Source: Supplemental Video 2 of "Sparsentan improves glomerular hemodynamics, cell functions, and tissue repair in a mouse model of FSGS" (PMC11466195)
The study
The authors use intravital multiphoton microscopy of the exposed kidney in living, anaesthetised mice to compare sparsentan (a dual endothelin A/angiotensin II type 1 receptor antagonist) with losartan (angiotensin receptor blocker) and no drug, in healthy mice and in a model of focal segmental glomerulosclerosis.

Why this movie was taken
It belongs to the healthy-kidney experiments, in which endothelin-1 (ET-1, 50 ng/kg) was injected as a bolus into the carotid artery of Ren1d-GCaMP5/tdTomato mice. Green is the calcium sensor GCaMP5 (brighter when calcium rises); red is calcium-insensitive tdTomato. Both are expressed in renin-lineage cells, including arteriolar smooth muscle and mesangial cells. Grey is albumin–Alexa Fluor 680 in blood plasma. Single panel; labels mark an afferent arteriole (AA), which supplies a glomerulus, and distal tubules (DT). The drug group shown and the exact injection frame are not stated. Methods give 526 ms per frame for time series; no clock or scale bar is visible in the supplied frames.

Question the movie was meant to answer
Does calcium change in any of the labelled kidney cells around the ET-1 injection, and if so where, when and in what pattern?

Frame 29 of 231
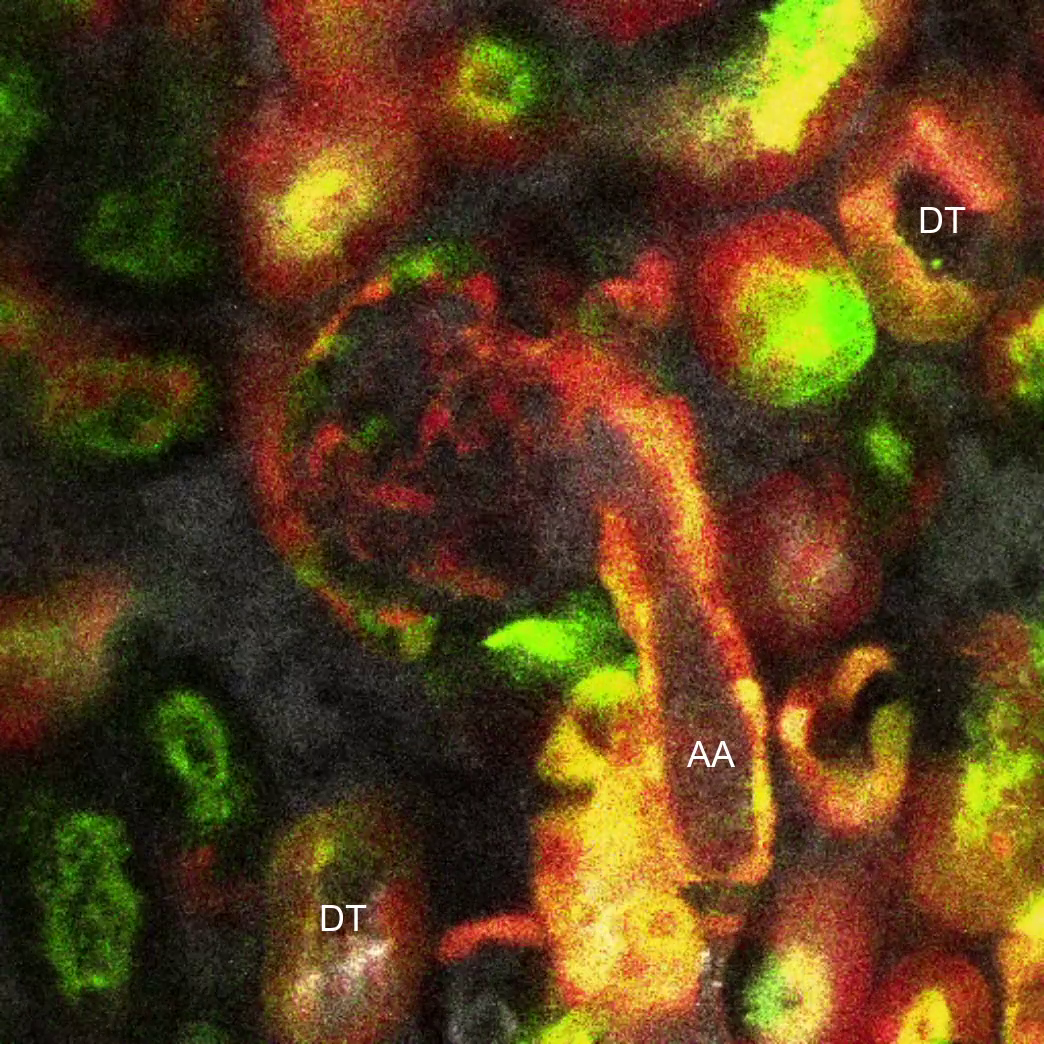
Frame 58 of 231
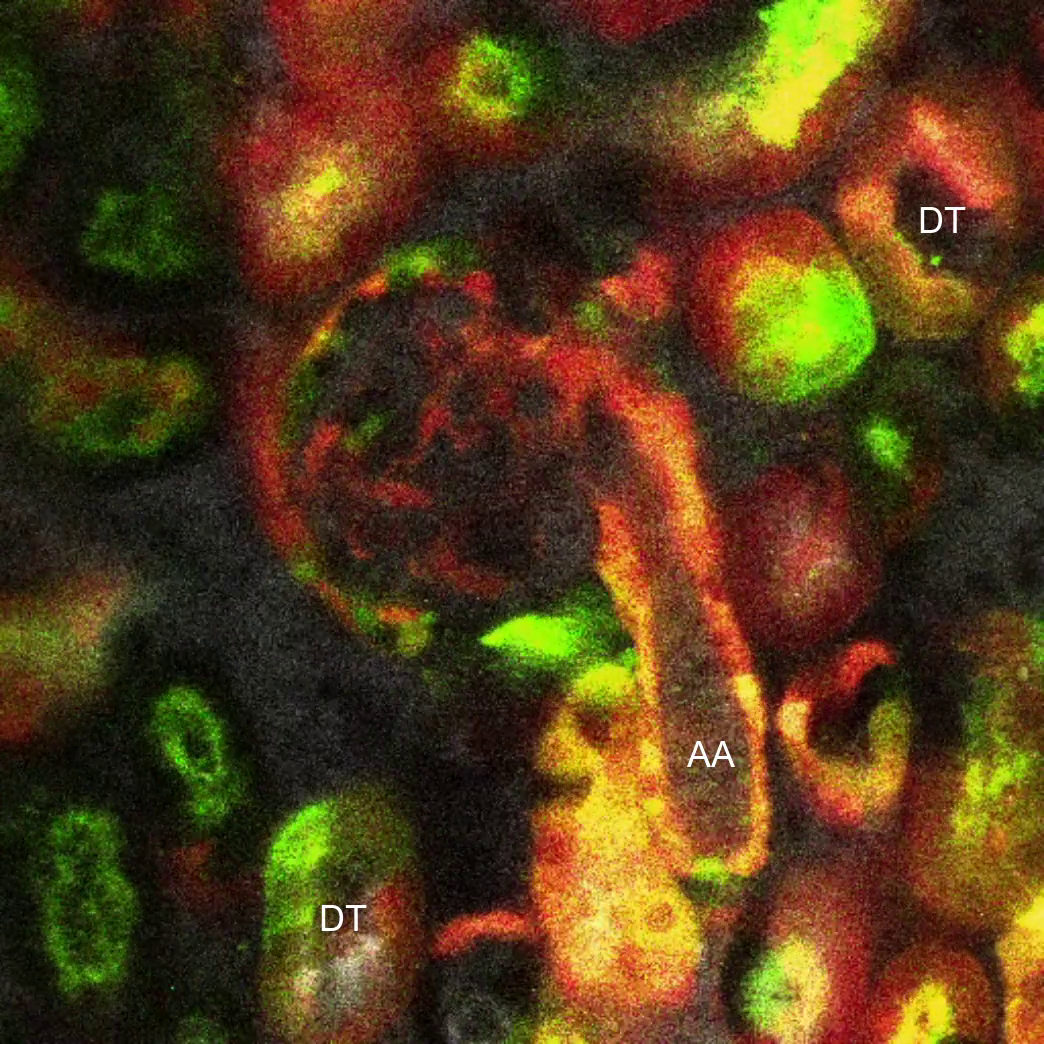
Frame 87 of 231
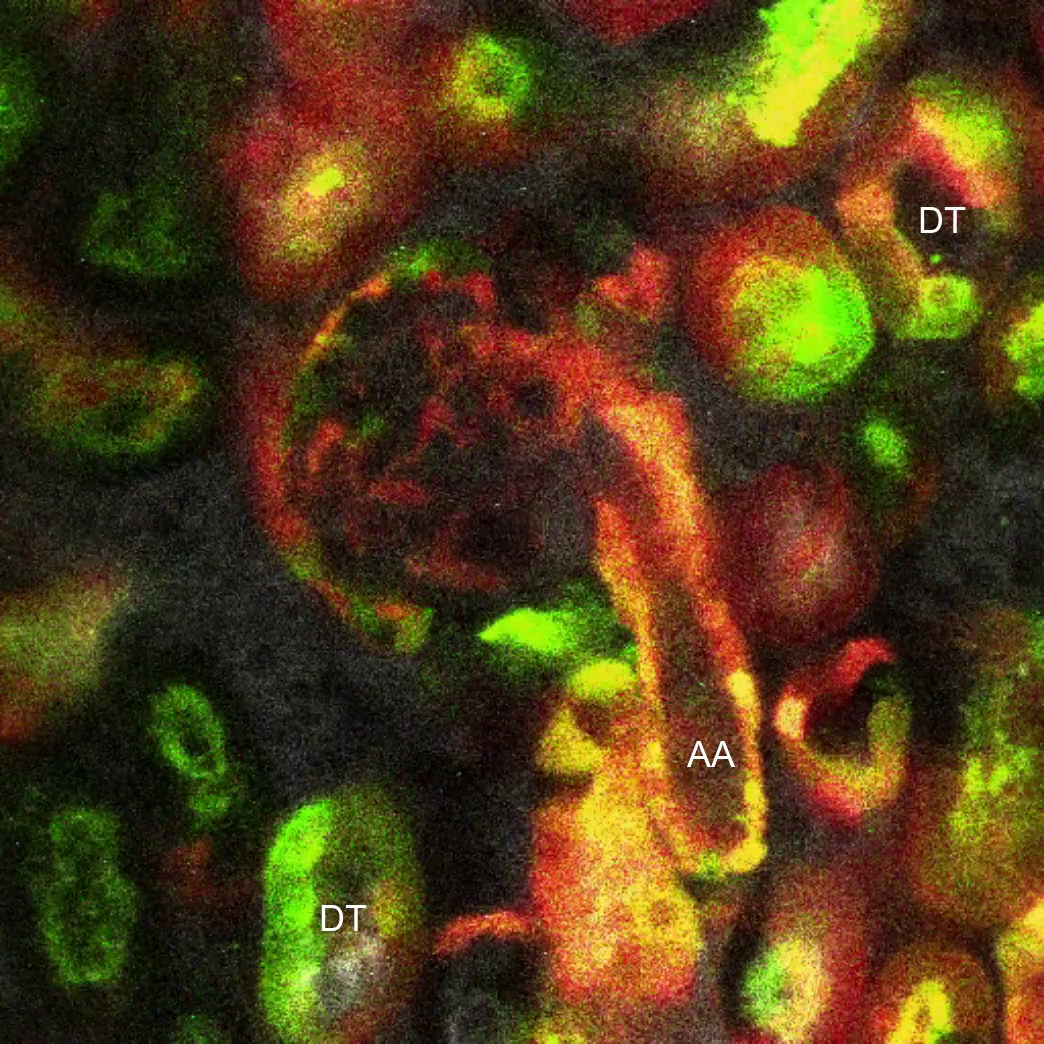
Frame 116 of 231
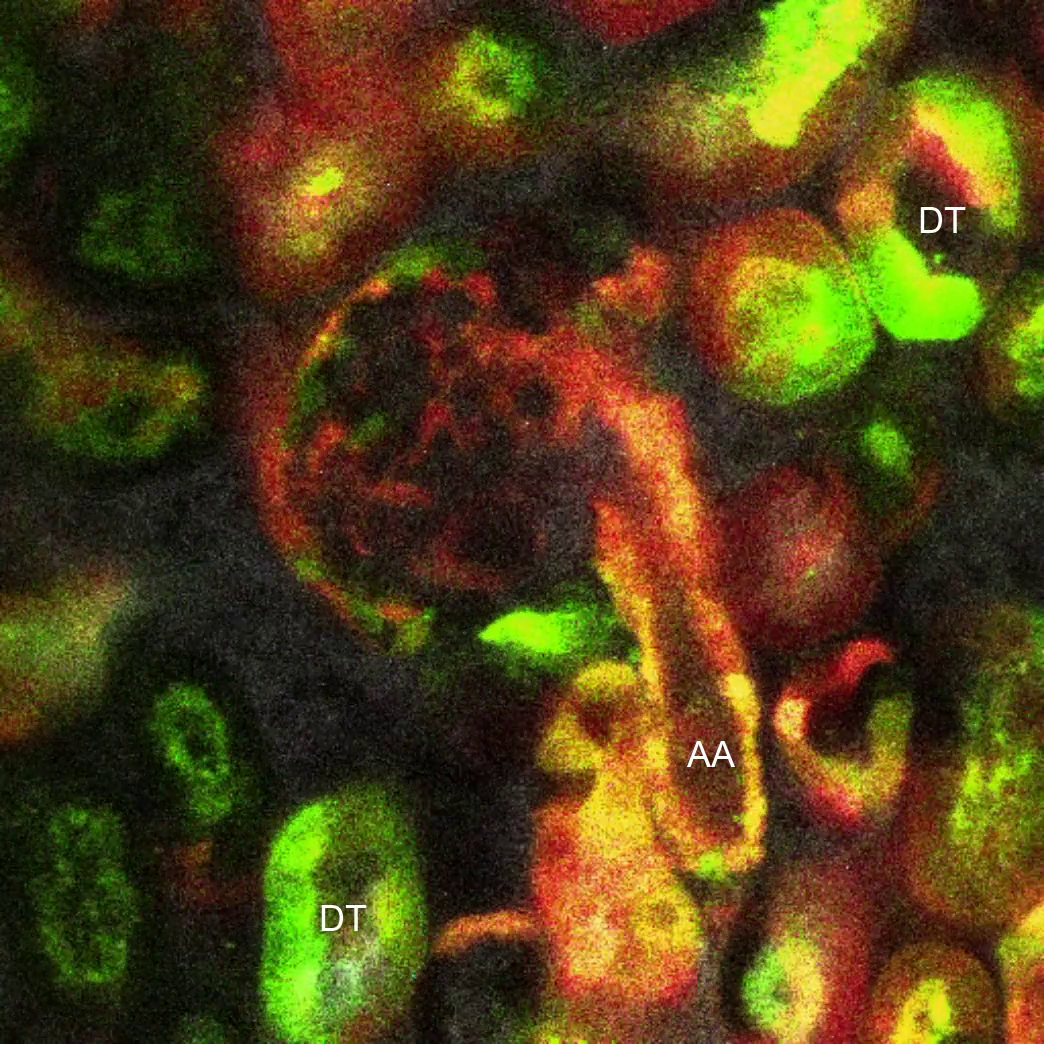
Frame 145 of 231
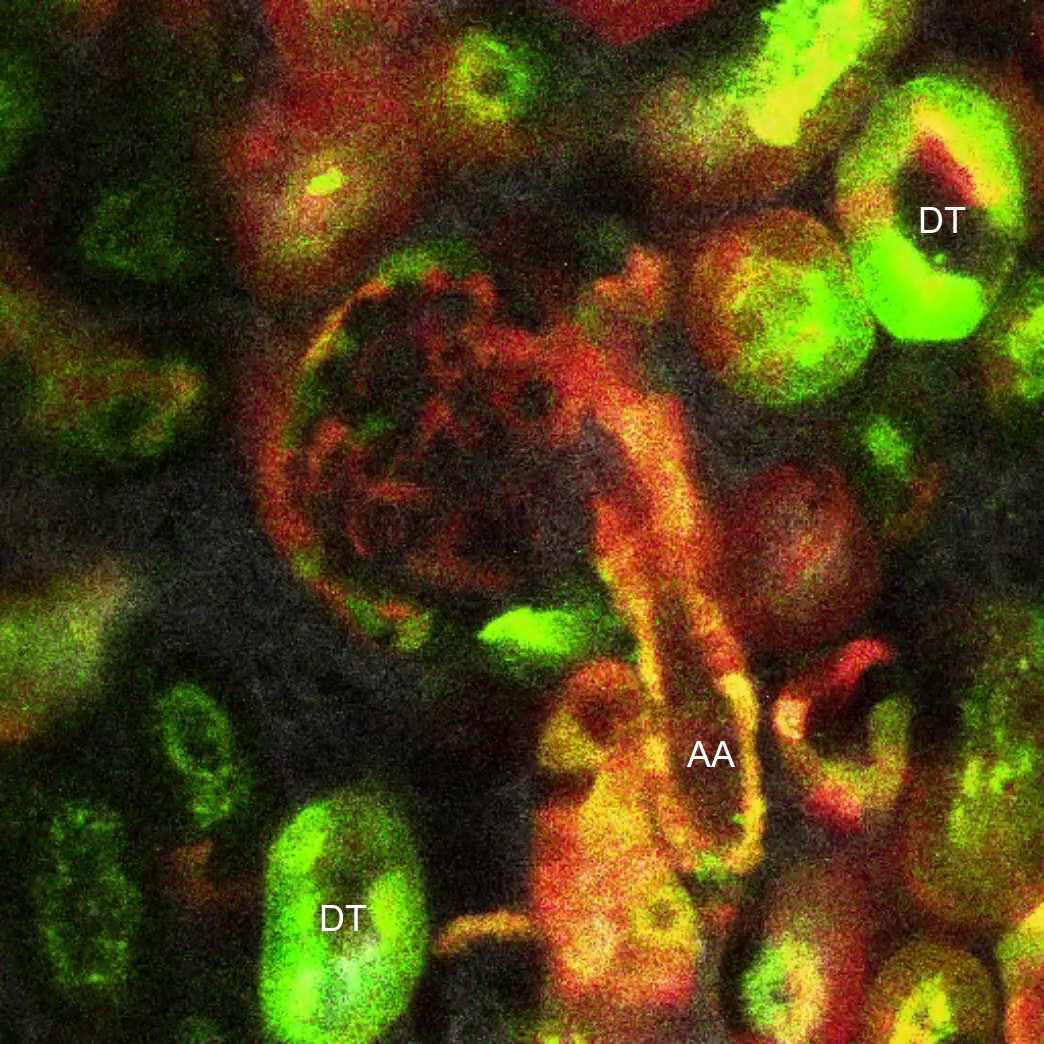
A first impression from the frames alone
Several tubular cells lose GCaMP5 while both labelled distal tubules gain it. Seen: the upper arc of the crescent goes from mixed signal to almost pure tdTomato by about frames 58-66 and stays so, while its lower part keeps GCaMP5. The bright round profile begins as a nearly filled GCaMP5 disc and, from about frames 93-125, shrinks to a patchy ring with more tdTomato showing. The notes recorded only the tip cell as falling. Established: flow can raise calcium in some distal and collecting duct cells. Inference: filtration may drop after the arteriole closes, so flow-dependent calcium could decay in one cell class while another class rises. Staggered times could reflect distance along the nephron.

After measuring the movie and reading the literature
One kidney tubule patch goes calcium-quiet after endothelin
In one movie of a living mouse kidney given a vessel-constricting hormone, one cell-sized patch of one tubule, whose calcium had been rising and falling, went quiet for a minute or so while labelled distal tubules lit up; the second tubule said to lose calcium did not, and the cause is untested.

Cause cannot be settled here: flow was not measured, no vehicle or clamp movie exists, and the one repeat I could test was negative. In Supplemental Video 1, none of 349 red-steady co-labelled patches fell by more than 1 log2.

The claim was that several tubular cells lose calcium signal while both labelled distal tubules gain it. One of two named examples survives. The upper arc of the crescent-shaped tubule goes dark in green while staying red. Since tdTomato reports the amount and position of the cell, that argues for a calcium fall. Its green/red ratio averages 0.36 before frame 40 and 0.057 in frames 80-160, with little red change. A moving red mask gives the same result, other parts of that tubule hold their ratio, and most of the decline precedes the local tissue jump. Against this, the arc's red pattern correlates slightly less across the event than its surroundings (0.914 versus 0.971), so a small depth change is not excluded.

The first reader missed that the arc was already active: 0.62, down to 0.17, up to 0.51, 0.36 and 0.60 before the quiet period, with partial recovery later. This is better described as activity stopping than as loss of a steady signal.

It is also rare. Of 414 red-steady patches, 4 fell by more than 1 log2, three of them in the arc, whereas 103 rose by more than 0.5. Lesser falls occur at the crescent base and in the reporter-rich profile, the latter moving. Of 14 patches active beforehand, only the three in the arc fell so far, so a general silencing of active tissue is not supported.

The bright round profile is not a second case: its ratio rises in six of six regions, and near-saturation made it look filled. Both distal tubules do rise.

The arc falls about 16-18 frames after the first vascular change. Loss of a flow-dependent drive is plausible, because the same laboratory found flow-raised calcium and spontaneous oscillations in collecting duct cells. But the arc was still rising while the arteriole first responded, and a chance lull in a fluctuating cell fits at least as well. The paper reports only increases, and I found no mention of falling cells; Figure 2 plots arteriolar calcium and diameters, not tubules. What remains is a single new example of a known kind.

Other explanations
1. Coincidental end of spontaneous calcium activity, unrelated to ET-1 (about 40%, now slightly the leading account). For: the arc swung between 0.17 and 0.62, and its fall in frames 1-9 preceded any vascular change; only one place did it, none in Video 1. Against: the later trough is deeper and lasts about 100 frames; smaller falls at the crescent base and in the reporter-rich profile occur in a similar period.
2. Direct or paracrine ET-1 action, e.g. a transient rise (frames 23-40) then depletion or desensitisation (about 15%). Against: it ends below baseline; distal tubules in the field stay high.
3. Hypoxia, interstitial pressure or mechanical pull (about 10%). Against: most of the decline (frames 41-55) precedes the 2 px local jump at frames 55-56.
4. Depth change, bleaching or display artefact: about 10% for the arc (red-pattern correlation 0.914 versus 0.971 nearby). For the bright round profile it is the preferred account: red fades as fast as or faster than green and early near-saturation exaggerates the fill. For the reporter-rich profile, motion is a serious confounder.

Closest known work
PMC3797415 (opened, passages): nearest. Same laboratory; raising flow 2 to 20 nl/min raises calcium 2.1-fold in dissected cortical collecting ducts, and a subset of duct cells in the living mouse oscillates spontaneously, abolished by suramin and absent in Cx30 knockouts. Same: patchy spontaneous tubular calcium activity that can be silenced. Left as new: one example of such activity stopping after an ET-1 bolus, with a genetic ratio reporter; time-linkage to flow is not shown here or there (they state flow was not measured).
PMC10904061 (opened, passages): PIEZO1 and flow-induced calcium rises in isolated ducts; rises, not in vivo silencing.
PMC12695021 (opened, passages): PIEZO2-dependent calcium oscillations in juxtaglomerular cells in vivo; other cell type.
PMC10772730, PMC11491169 (openings only): duct Piezo1; flow-induced K+ secretion.
Source PMC11466195 (opened): opposite sign, ET-1 raising distal tubule calcium.

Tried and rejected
Tested whether previously active tissue generally goes quiet: no. Prior range correlates with rising (rho +0.27, overlapping patches of few cells, so the p value is not independent evidence), and 11 of 14 active patches did not fall by more than 1 log2. Tested repeat in Video 1: 0 of 349. Duplicate or spliced frames: none. Bleaching: whole-field red falls 17%, too little and in the wrong channel for the arc. Rigid whole-field registration was inadequate because tissue moves unevenly; local registration, a moving red mask and a dense warp were used. Grey contamination: subtracted; the arc's fall grew. Bright profile as a faller: rejected on ratio. Positive control: the measure detects the visible distal tubule rises. An automatic superpixel attempt failed on a software version and was replaced by the grid. Searches found no report of tubular calcium silencing by endothelin in vivo.

